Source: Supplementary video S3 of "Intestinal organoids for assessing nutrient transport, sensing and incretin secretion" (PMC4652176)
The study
The authors grow organoids from mouse small-intestinal crypts in Matrigel and test whether they can serve as an in vitro model for nutrient and drug transport, gut hormone secretion and live imaging of signalling inside the cells.

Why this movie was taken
It belongs to the live-cell imaging part, where dye-loaded organoids are filmed while a compound is added. One panel shows an organoid in false colour, probably a two-excitation fluorescence ratio; no colour scale is given. The caption does not name dye or compound. From the file order it is probably the pH indicator BCECF-AM (490/450 nm, normally lower when cells acidify; an image every 3-7 s), with the dipeptide Gly-Sar (50 mM) or the protonophore CCCP (40 µM) added. The calcium indicator Fura-2-AM (340/380 nm, higher when calcium rises; every 5-10 s), with ATP or glucose, cannot be excluded. Genotype is probably wild type. Moment of addition, total time and scale are not stated.

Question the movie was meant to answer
Does the ratio signal in the organoid change during the recording, and if so when, where and how evenly?

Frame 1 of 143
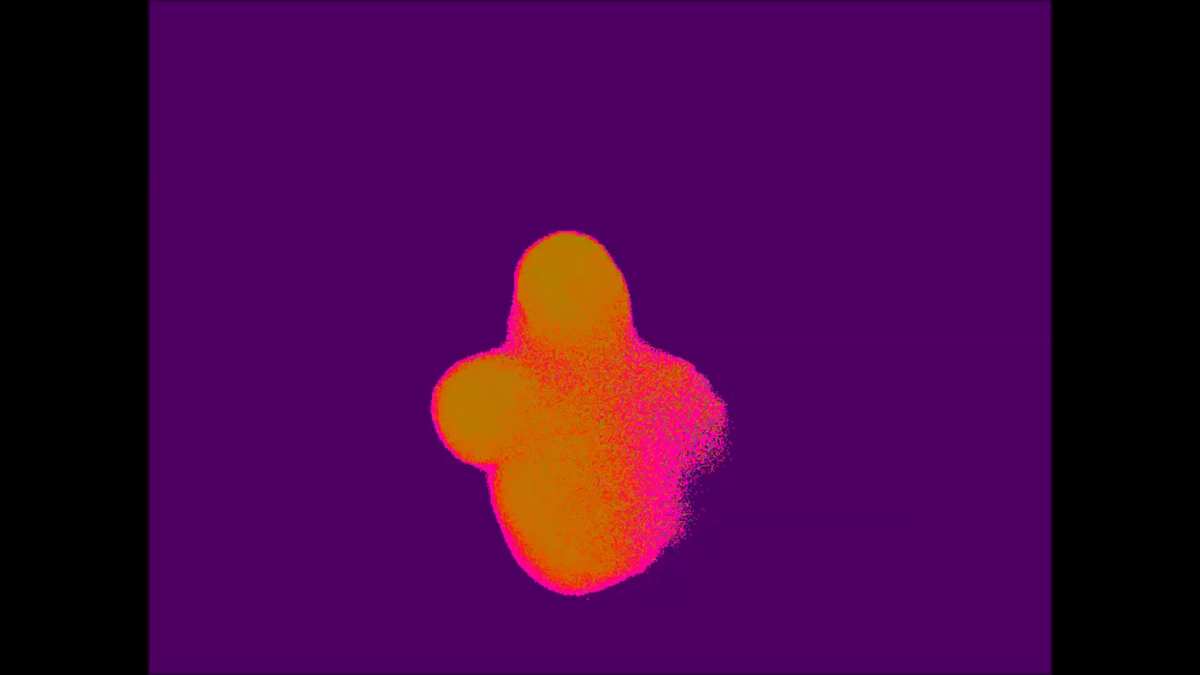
The epithelium of a mouse small-intestinal organoid is folded into a closed body with rounded, crypt-like buds, two of them clear and one large lobe opposite the upper bud. In organoids of this kind, stem and Paneth cells sit in the buds, while absorptive enterocytes and scattered goblet and enteroendocrine cells line the central region. The apical membranes face an enclosed lumen and the basolateral membranes face the Matrigel, so a compound added to the bath meets the basolateral side first.

The dye is probably BCECF, which would report cytosolic pH. Gly-Sar entering with protons through apical PepT1, or CCCP carrying protons across membranes, should then load the cells with acid, against which Na+/H+ exchangers and bicarbonate transport normally defend. If the dye is Fura-2, the same map would report calcium.

At this moment the organoid is probably at rest, though the time of addition is unknown. Both buds and much of the large lobe share a nearly even ratio, with no single cell or patch standing out. The centre and the flank opposite the side bud read differently and grainily; weak dye signal or tissue out of focus could produce this, so I would not yet call it a regional difference in pH or calcium.

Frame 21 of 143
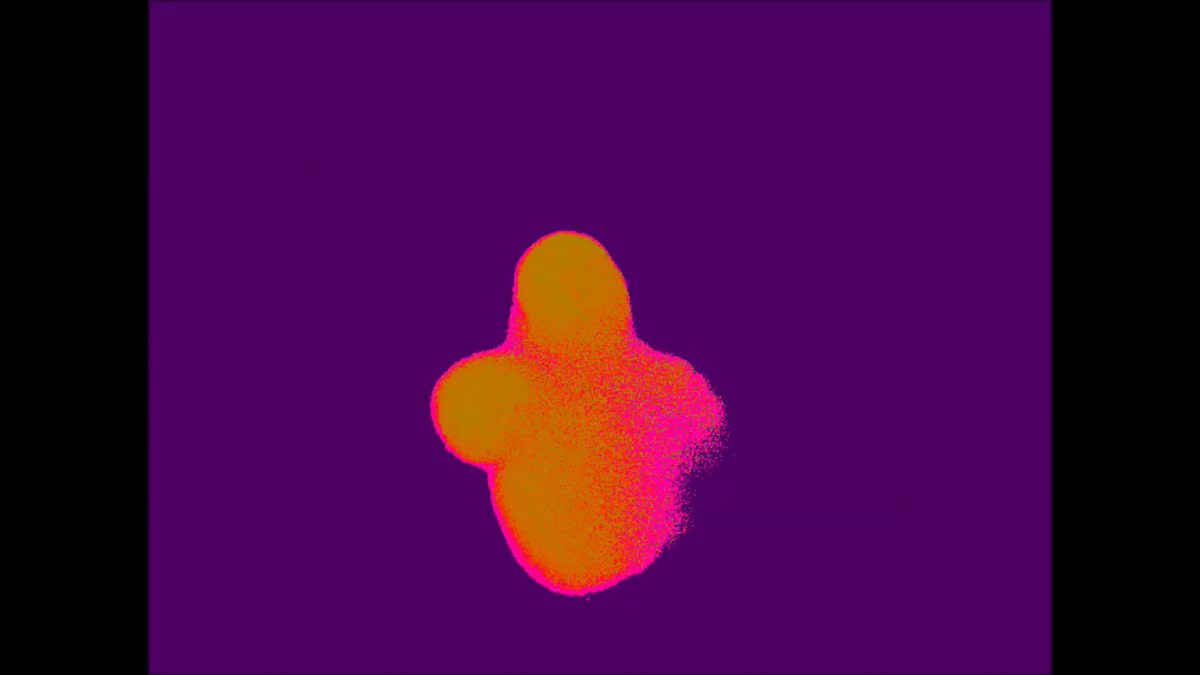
The epithelium holds a steady state over this interval: the ratio in both buds and the large lobe stays where it began, and no cell, bud or front of cells departs from it. If the dye is BCECF, acid production and leak are probably being balanced by acid extrusion, so cytosolic pH stays level. If it is Fura-2, no calcium transient large enough to show at this resolution has occurred. Either no compound has been added yet, or it has not yet produced a visible effect.

The earlier note needs a small refinement: the two buds keep a slightly different ratio from the large lobe throughout. A stable offset like this could be a real bud-to-lobe difference in resting pH or calcium, but uneven dye loading or tissue depth would do the same. The grainy flank only flickers without a trend, which supports weak signal there rather than local physiology.

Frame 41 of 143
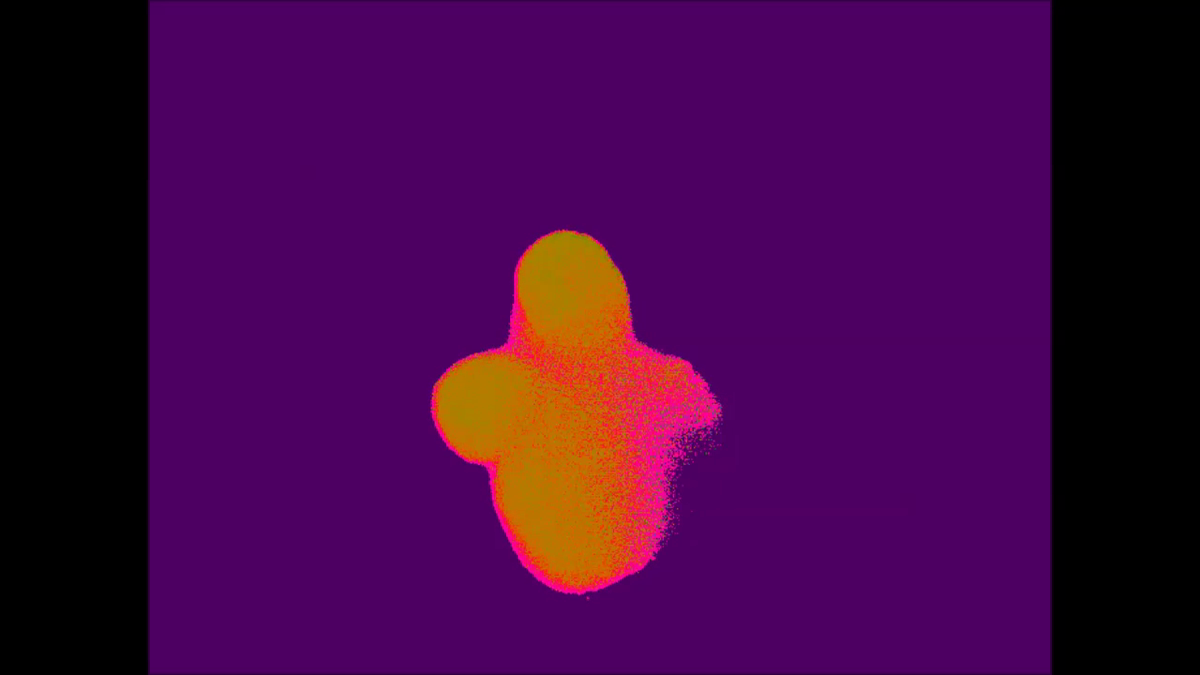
The epithelium leaves its steady state rather suddenly. The ratio in both buds and the lobe holds flat through most of the interval, then breaks away close to its end, within one or two images. Only 34 distinct images underlie the 143 frames, so for BCECF this interval lasts about 15-35 seconds, and the break falls roughly half a minute to a minute into the recording. All three regions depart together within about one image, with no leading cell or front, which points to a stimulus shared by the whole organoid. Slow baseline drift and ordinary bleaching fit poorly, because both should have run from the start. A compound arriving is the likelier cause, and a tiny one-off shift of the organoid at the same moment suggests a disturbed bath, though no addition is marked.

The ratio is probably falling. Another recording from this study uses these false colours as one continuous scale, with the masked background next to its low end, and the buds and lobe are moving toward that end. If the dye is BCECF, protons are then entering or forming faster than the cells extrude them; if it is Fura-2, calcium would be falling, which does not look like an evoked calcium signal.

The weak flank begins to recede at the same point. The pH-sensitive signal of BCECF dims on acidification, so faint tissue could drop below the display threshold for the same reason.

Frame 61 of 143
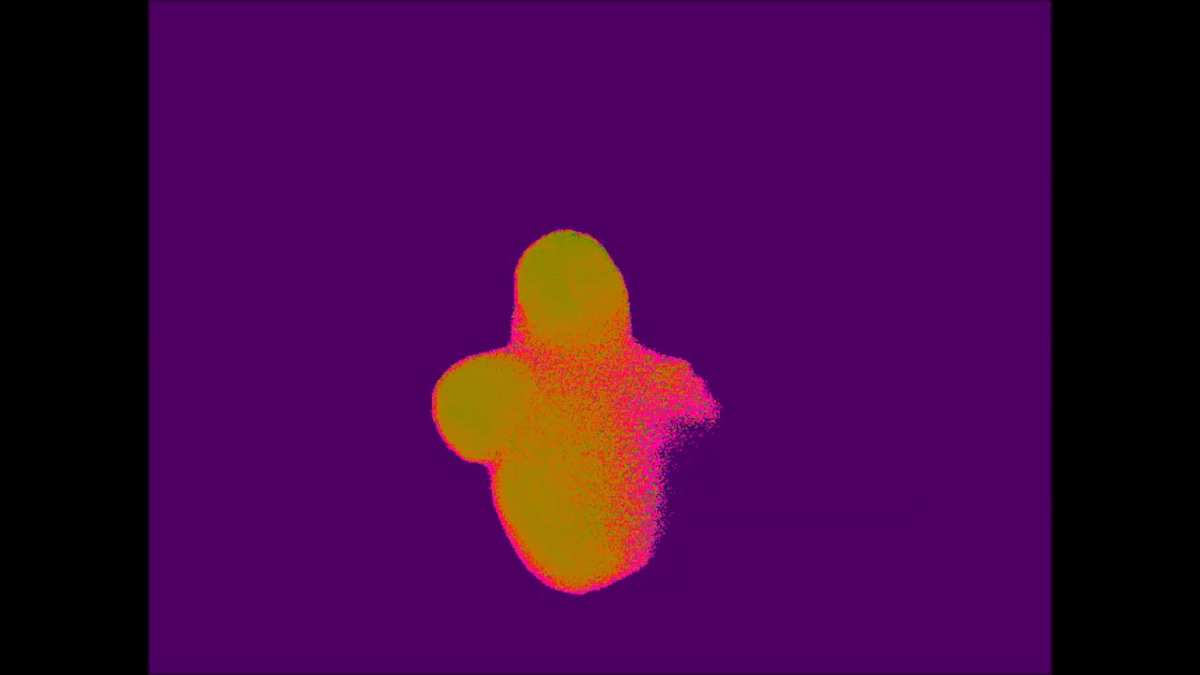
The epithelium moves steadily away from rest in the direction that began at the break. The ratio in both buds and the large lobe shifts together over most of the interval, then holds still in the last images. The buds stay ahead of the lobe by roughly their original offset, and the lobe now reads about where the buds began the interval, so the cells share one change rather than pass a wave between them.

On the probable reading that the ratio is falling, BCECF would report continuing cytosolic acidification. Proton entry with a dipeptide or through a protonophore would both do this: in human duodenal organoids Gly-Sar and CCCP each acidified BCECF-loaded cells, whereas ATP raised calcium in Fura-2-loaded ones (PMC7516017). A calcium rise would run the other way, so an ATP response is unlikely here.

Simple dye fading does not explain the sudden start or the pause. The blurred flank keeps receding while the sharply outlined buds hold their shape.

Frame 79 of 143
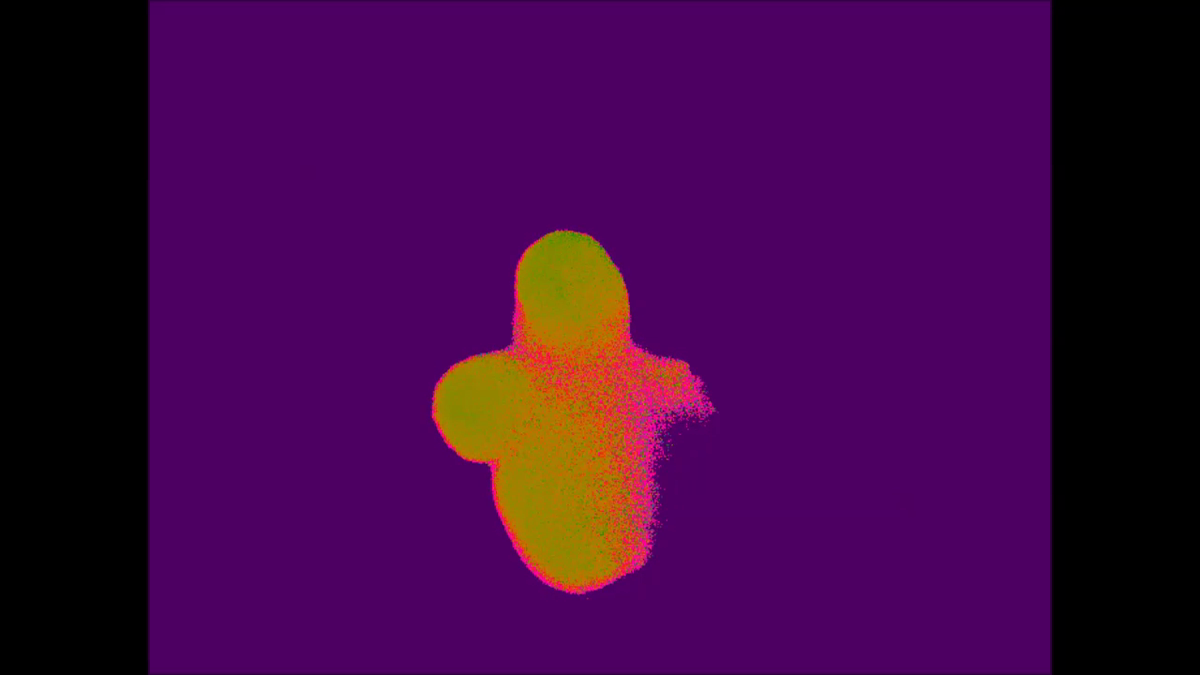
The epithelium pauses briefly and then moves further from rest, in the same direction and without recovering. The standstill seen at the end of the last interval lasts about another image in every well-labelled region, after which buds and lobe resume together. If the dye is BCECF, acid loading still exceeds extrusion, and Na+/H+ exchange or other pH defences have not visibly brought the cells back. The shared pause suggests a change in supply of the stimulus or in the recording rather than a decision of individual cells.

The large lobe approaches the value the buds had at the start of the interval, and the buds have moved further on. The outer cap of the bud opposite the lobe has gone slightly further than the side bud, while the lower part of the lobe has moved almost as much as that cap. The response is therefore shared but not perfectly even; access of the compound, transport capacity or dye signal could each explain this. No front travels from the cap into neighbouring tissue.

The weak flank continues to thin while the buds hold their shape. Its loss accompanies the ratio change rather than running from the first frame, so steady bleaching alone is a poor explanation.

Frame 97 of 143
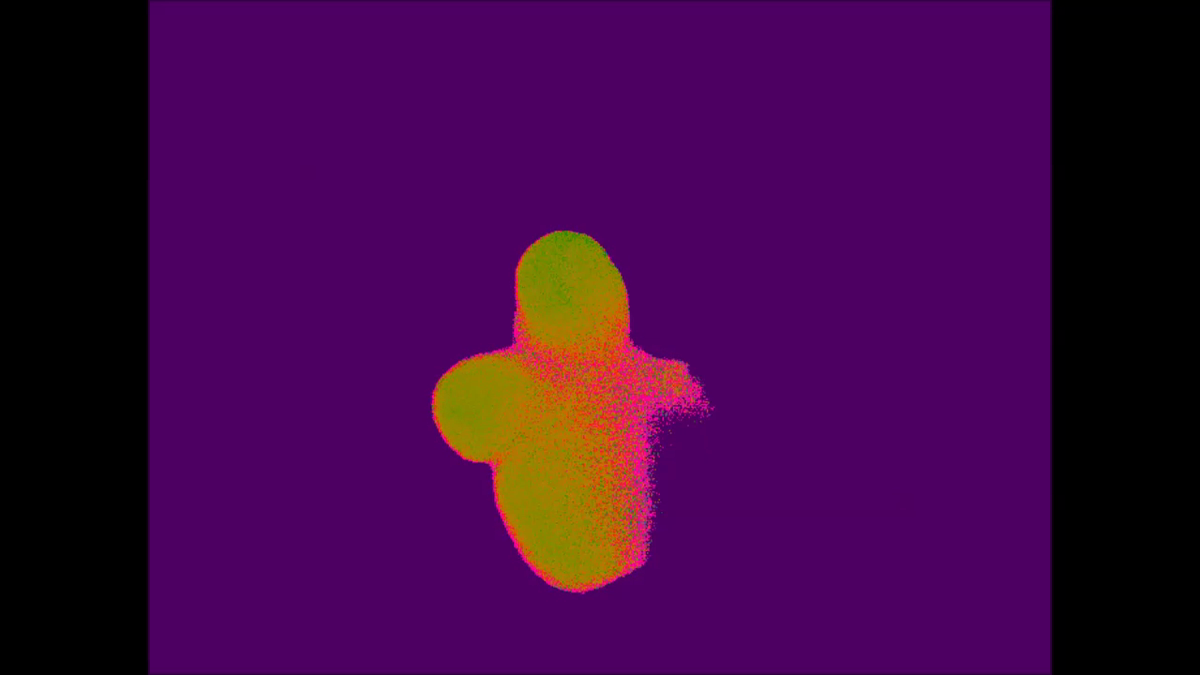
The epithelium goes on changing the same way, more slowly, still without recovery. The step over this interval is small, clearest in the bud opposite the lobe but also measurable in the side bud and the lobe. If the dye is BCECF, acid loading still exceeds extrusion, by a smaller margin.

Within the leading bud, the cap and the half nearer the side bud are now further along than the opposite half. This area deepens gradually in place, so it is better read as cells with a slightly different starting value or rate than as a signal passing between neighbours. Transport capacity, access of the compound or tissue thickness could set that difference.

The interval holds only about four newly acquired images, so it lasts roughly 12-28 seconds if the dye is BCECF. The change since the break has thus built up over about a minute or so. Dipeptide-coupled proton entry and a protonophore both remain possible on that scale; a drift with no stimulus is harder to reconcile with the flat start.

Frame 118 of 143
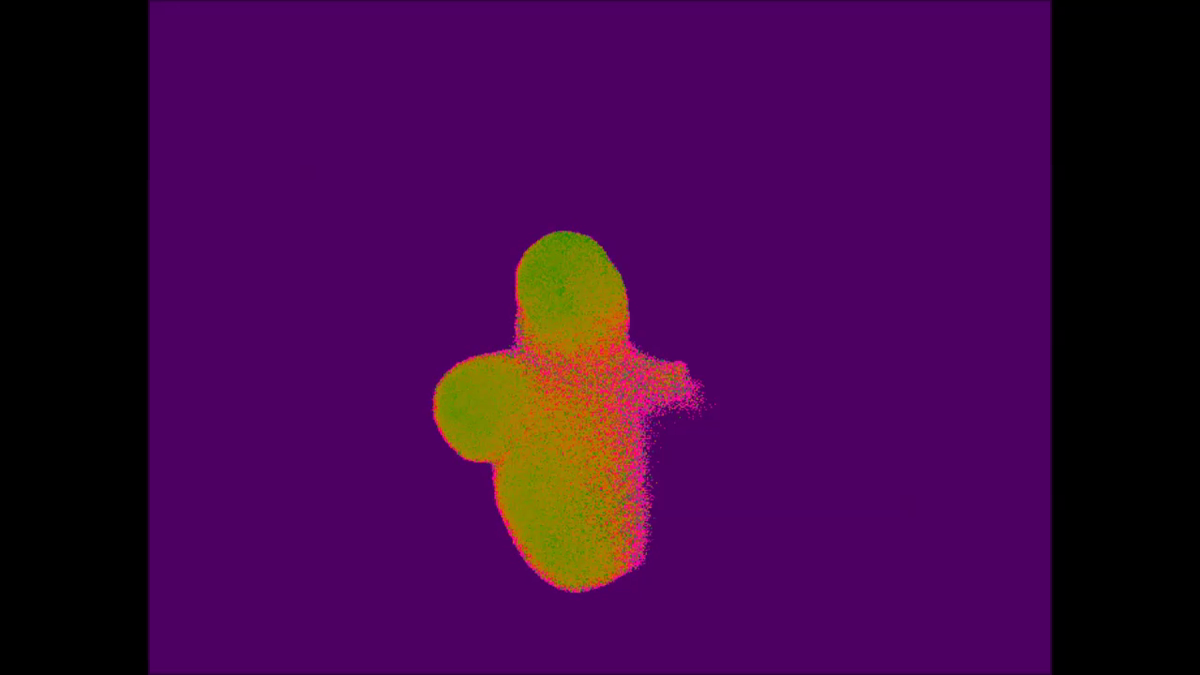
The epithelium moves further from rest in the same direction, and the step is clearer than in the last interval. It still builds gradually, without a jump or recovery. The bud opposite the lobe reads furthest along in its cap and the half nearer the side bud. The side bud's outer part now reads about where that leading area began the interval, and the large lobe follows. Each region changes in place, so the cells probably share one process.

Much of the apparent bud lead is the offset the buds had at rest. Counted from their own starting values, the lower lobe has changed nearly as much as the leading cap, and the bud half away from the side bud has changed least. Crypt-like buds and lobe therefore respond to a similar degree.

If the dye is BCECF, pH defence has still not restored balance. Strong acidification of crypt-like buds is not what apical PepT1 alone predicts, because in mouse jejunum PepT1 is enriched in villus cells and poorly or not expressed in crypts (PMC4890533). A protonophore should acidify all cells. Gly-Sar is not excluded, since these buds carry no cell markers and a separate basolateral peptide uptake has been described (PMC7516017).

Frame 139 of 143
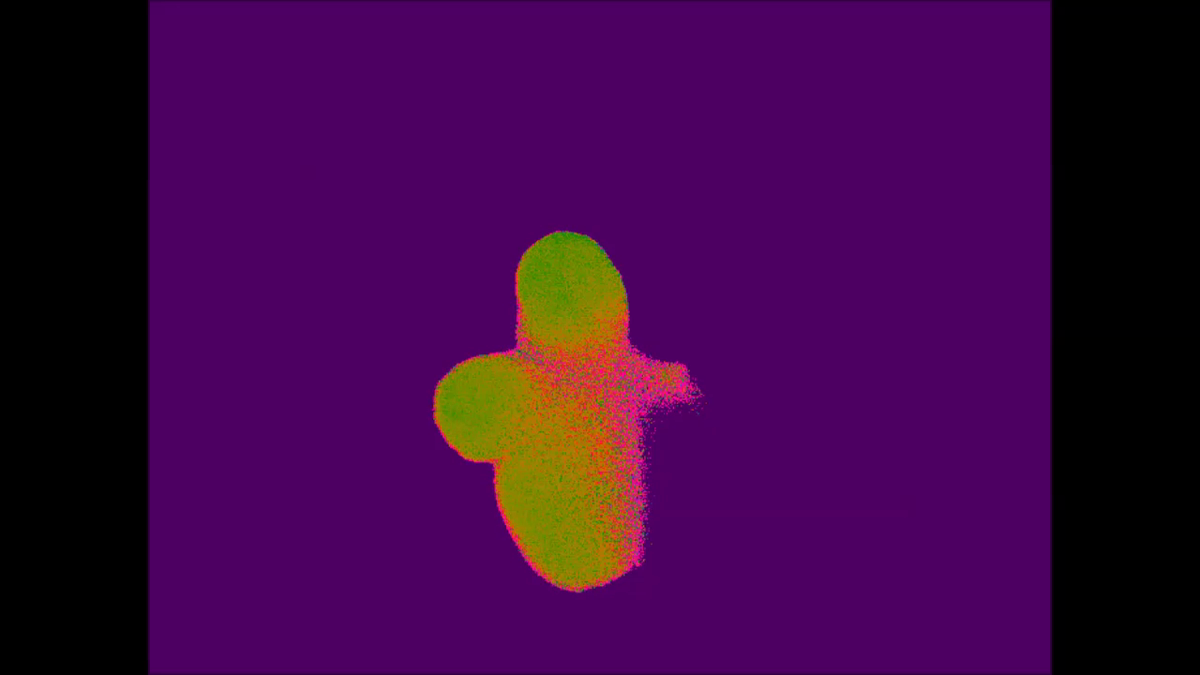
The epithelium changes a little further and then levels off. The leading bud, including its other half, the side bud and the lobe all move on for the first few images, but over the last four images they stay nearly level. The levelling appears in regions that read differently from one another, so it is not simply the end of the colour scale. If the dye is BCECF, proton entry and extrusion may be coming into balance at a more acid pH. It covers only about 9-21 seconds, so it could also be another pause, and there is no recovery toward rest.

The central region and weak flank have not joined the shared change. They become grainier and in the last images move slightly toward the value of the dim margins, so the response should be limited to the well-labelled buds and lobe. Weak signal makes the ratio there unreliable.

So far, then, the ratio was flat, broke away at once in buds and lobe, fell probably and gradually with brief pauses, and levelled off, without a travelling wave or reversal. That is what a compound loading the cells with acid would produce, but the course alone cannot tell Gly-Sar from CCCP.

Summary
The organoid is a closed mouse intestinal epithelium whose crypt-like buds and large lobe enclose a lumen. In such tissue, cytosolic pH reflects acid production and proton entry balanced by Na+/H+ exchange and bicarbonate transport; calcium reflects entry and store release balanced by pumps. The dye, probably BCECF, would report pH; Fura-2 would report calcium.

The ratio was flat from frame 1 to about 37, then broke away between frames 37 and 41 in both buds and the lobe together. It continued one way, with a brief standstill around frames 58-67, and levelled off over frames 126-139 without recovering. The central region did not share the change, and the dim flank shrank mostly after the break. The movie carries no clock. Its 143 frames contain only 34 distinct images; if each is one BCECF acquisition, it spans about 1.7-4 minutes, with the break about half a minute to a minute in and the change lasting roughly 1-2.5 minutes. The ratio probably falls, judging by the order of the false colours in a companion recording. With BCECF that means acidification.

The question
Largely answered. The ratio does change, starting at frames 37-41 after a flat baseline. The start is common to buds and lobe within about one image. The size is moderately uneven: the bud opposite the lobe changes most in its cap and the half facing the side bud, the lower lobe nearly as much, and the bud's far half least. The buds' apparent lead is mostly an offset present at rest. No front travels.

The flat baseline, sudden shared start and tiny shift of the organoid at that moment make a compound addition likely, and baseline drift or bleaching alone unlikely; the addition itself is not marked. The direction is inferred, since no scale is shown. The companion recording, probably a calcium response, jumps within one image in the opposite direction and partly recovers, so an ATP response is unlikely here. Gly-Sar and CCCP, which both acidify human organoids (PMC7516017), cannot be separated.

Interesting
The buds differ from the lobe from the first frame, probably toward a lower ratio. If the dye is BCECF, this would fit the lower pH measured at the crypt base of mouse organoids, about 7.2 against 7.4 in the crypt column, which depends on NHE1 (PMC10290085). Confidence is low, since loading and thickness also differ and dim tissue reads high here. Calibrating each region with nigericin/high K+ alongside crypt markers would test it.

The flank loses area mostly after the ratio breaks away: about 2% of the displayed outline goes before, then 17% after. Acidification dims the pH-sensitive BCECF signal, so the loss may be part of the same response. Confidence is moderate, because dye export, leak or a focus change at addition could coincide. Raw single-wavelength stacks would settle it: only the pH-sensitive one should fall.

Crypt-like buds respond about as strongly as the lobe, although PepT1 is poorly or not expressed in crypts (PMC4890533). A protonophore, or peptide uptake not limited to apical PepT1, would explain this. Confidence is low without cell markers. Repeating the recording in PepT1-deficient organoids, with amiloride to block proton export, would separate these and show whether the late levelling is pH defence.

